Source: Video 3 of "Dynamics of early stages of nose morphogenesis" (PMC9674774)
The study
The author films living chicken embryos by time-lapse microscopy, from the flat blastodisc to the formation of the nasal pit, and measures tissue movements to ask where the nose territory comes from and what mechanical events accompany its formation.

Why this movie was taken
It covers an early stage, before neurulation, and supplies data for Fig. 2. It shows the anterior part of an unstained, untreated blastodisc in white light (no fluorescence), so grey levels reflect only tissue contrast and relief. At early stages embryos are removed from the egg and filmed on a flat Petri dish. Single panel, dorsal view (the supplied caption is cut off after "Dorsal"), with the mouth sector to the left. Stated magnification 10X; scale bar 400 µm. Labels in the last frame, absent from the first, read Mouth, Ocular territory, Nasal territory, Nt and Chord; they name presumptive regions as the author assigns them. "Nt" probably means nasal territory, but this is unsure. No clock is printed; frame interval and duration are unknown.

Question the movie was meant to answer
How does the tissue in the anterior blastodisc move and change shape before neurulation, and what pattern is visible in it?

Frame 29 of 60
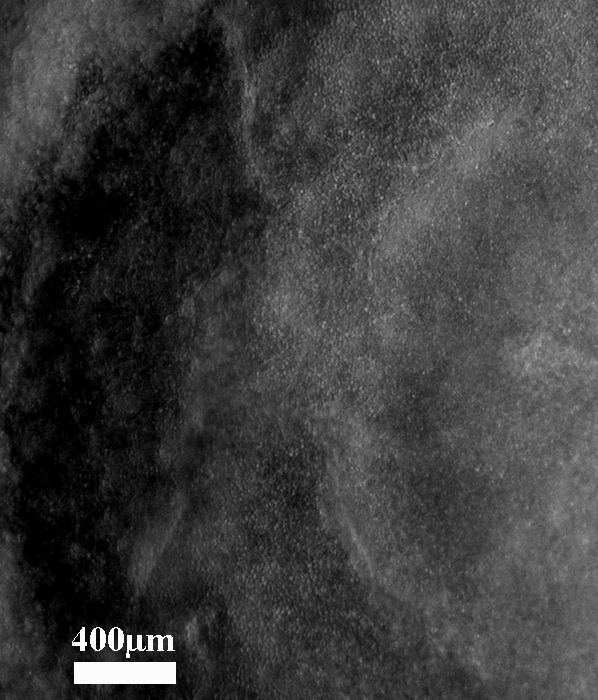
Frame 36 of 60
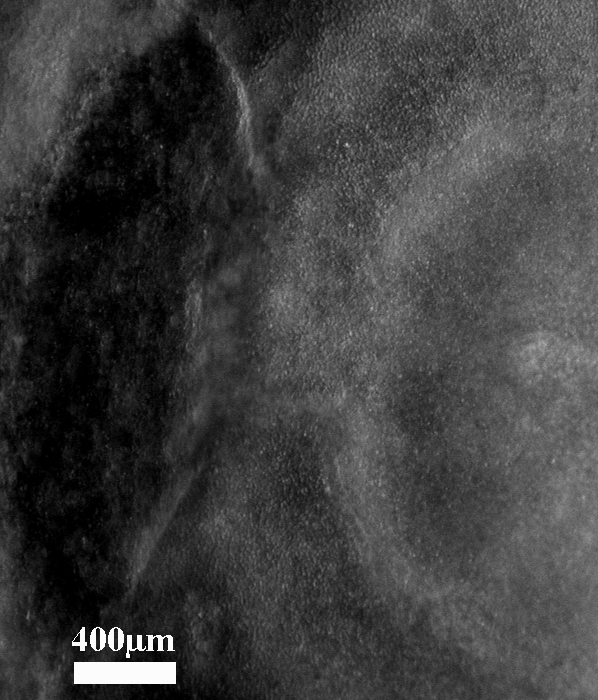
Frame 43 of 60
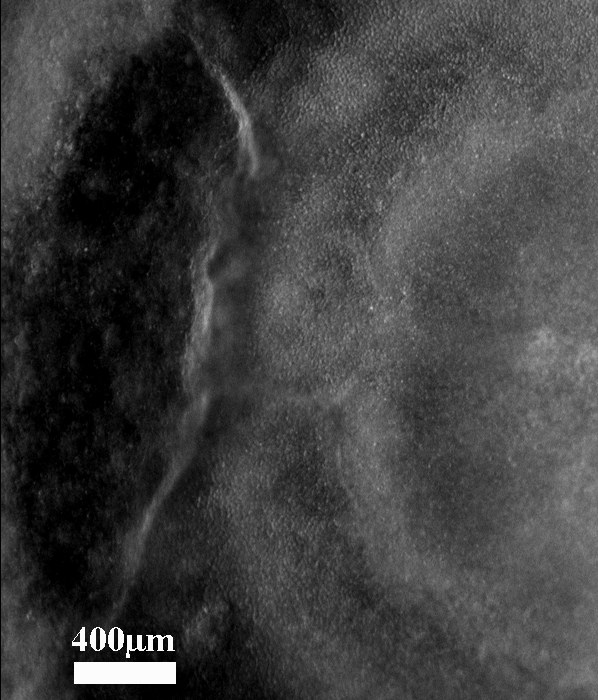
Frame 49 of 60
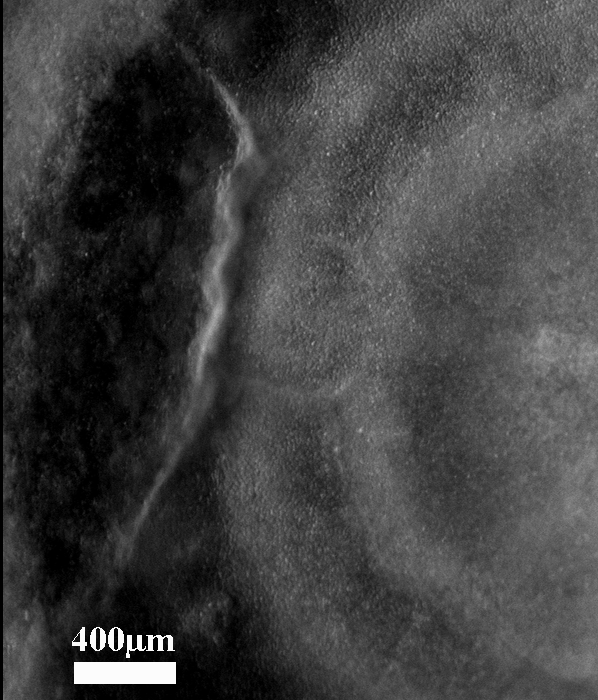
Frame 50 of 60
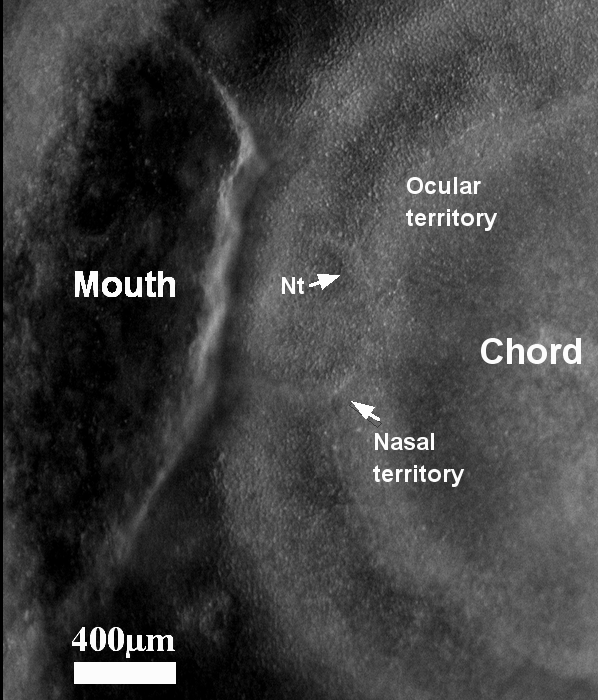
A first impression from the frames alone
The mouth-side fold runs parallel to flank convergence, so a second, axial compression probably makes it. Seen: the strongest movement is flank-to-midline, yet the middle of the fold runs across the midline, nearly parallel to that movement. Shortening along a line does not by itself fold a sheet along that line. The segment sharpens while lobed tissue moves mouthward, the segment moves inward, and flank convergence slows (notes 6-7). Its transient undulations lie along the fold's length, where side-to-side shortening would put them. Inference: axial collision raises the fold, and flank convergence only wrinkles it. This separates two drivers that the notes treat mostly as one compression, and fits the author's concentric rings poorly if a single contraction makes everything.

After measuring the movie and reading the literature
Chick head fold forms where tissue shortens front-to-back
In both chick embryos measured in detail, the middle of the fold in front of the future head lies where tissue shortens front-to-back much more than side-to-side, but the movies cannot show whether that shortening is caused by pushing, by local folding, or by the fold tilting out of view.

What cannot be settled comes first. These are flat views without depth or cuts, so they show how tissue moved, not what force folded it. A test of my own preferred reading in a second embryo came out against it.

The fold looks like the head fold, the crescent where the front of the embryo lifts off the dark proamnion. The name is my inference; the paper calls it the edge of the mouth sector. In Video 5 a comparable crescent becomes the rim of the head.

The first reader noticed that the middle of the fold runs nearly parallel to the strongest tissue flow, and predicted front-to-back shortening across it. That is seen in 2 of 2 embryos measured in detail. In the main movie the fold zone first stretches by about 0.5% per frame, reverses near frame 26, and ends shortening at 3.7%, against 0.9% along the fold. All 15 overlapping image rows agree in every variant tested for frames 28-48. In Video 5 it shortens axially by 3.8-8.0% per frame in 6 of 6 frame pairs, with at most 2% side to side. Video 2 supports this weakly.

Whether this is a collision is open. In the main movie, tissue on both sides moves away from the mouth until about frame 33, and tissue behind turns mouthward only later. Both flanks stretch while the fold forms, as if drawn in by local folding. Contrast rises about eight frames after shortening starts. But Video 5 shows neither steady stretching on both sides nor a clear lead of shortening over the visible edge, and its head tissue advances nearly as a block, which suits the collision rival. Tilting out of plane would also shorten the image. I therefore limit the stretching-flank pattern and the timing to one embryo.

Side-to-side convergence does not vanish: along-fold shortening persists while flank closing falls from 5.0 to 3.0 px/frame, and undulations appear. That it only wrinkles the fold is untested. In Video 5 the strong lateral shortening lies behind the fold, not in its middle.

The source paper plots displacement for this embryo (Fig. 2) and, from another embryo, argues that stresses at right angles act in succession (Fig. 3). The two-driver idea is thus partly the author's. What remains is a strain measurement across a known fold, and a remembered paper on head fold mechanics that I could not open may already report it.

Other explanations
1. The reader's axial compression or collision. For: both sides converge late in the main movie (+1.10 and -0.80 px/frame, frames 35-49); in Video 5 the head tissue advances almost as a block into front tissue that moves more slowly. Against: in main frames 24-33 both sides moved away from the mouth (+0.55 and +0.34), and both flanks stretched. About 0.3.

2. Projection only: the fold is raised by other forces, such as side-to-side bending of a curved plate, and axial shortening is its shadow. For: no depth data; lateral shortening present throughout; in Video 5 shortening becomes clear at pair 15-16, about when the edge appears. Against: in the main movie shortening precedes relief by about 8 frames, though low relief could be unseen. About 0.25.

3. Shading, focus or fixed pattern. Against: drift at most 0.4 px/frame; sign change away from ridge; fixed-pattern removal and 3-frame steps leave it unchanged. About 0.05.

Side-to-side wrinkling of the fold: compatible with about -0.95 %/frame along it and undulations. That convergence ONLY wrinkles it is untested.

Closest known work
Nearest opened: PMC9674774 (source). Same embryo, displacement map, folding along lines, and the two-stress cascade. Left as new: the across/along strain and its timing at this middle fold.

PMC8993754 (passages opened): biaxial tension model, orthoradial then radial contraction; same two-axis idea; no head-fold strain in the passages read.

PMC10973335 (passages opened): says the embryo folds by buckling locked along lines; no head-fold strain in the passages read.

Not opened, memory only: Varner, Voronov and Taber 2010 on forces in chick head fold formation. Searches did not find it and a guessed id was unavailable. It may already contain this result, so novelty is limited by that gap.

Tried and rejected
- General 'sink between stretching flanks': tested in Video 5 and not repeated; now limited to the main embryo.
- 'Shortening precedes the fold' as a rule: main movie only. In Video 5, fold-zone strain before pair 15-16 was small and mixed, so the early convergence I read from integer tracking is not firm.
- Fixed pattern, window size and slow-motion bias as causes of the stretching: rejected.
- Moving ridge shading as sole source: rejected.
- Video 4: fold not resolved. Video 2: integer-pixel support only.
- Frame differences in a check were wrong (unsigned wrap), redone; a check returned no output and was split into checks.
- The link and inner bands named in the finding were not analysed as separate strain segments.

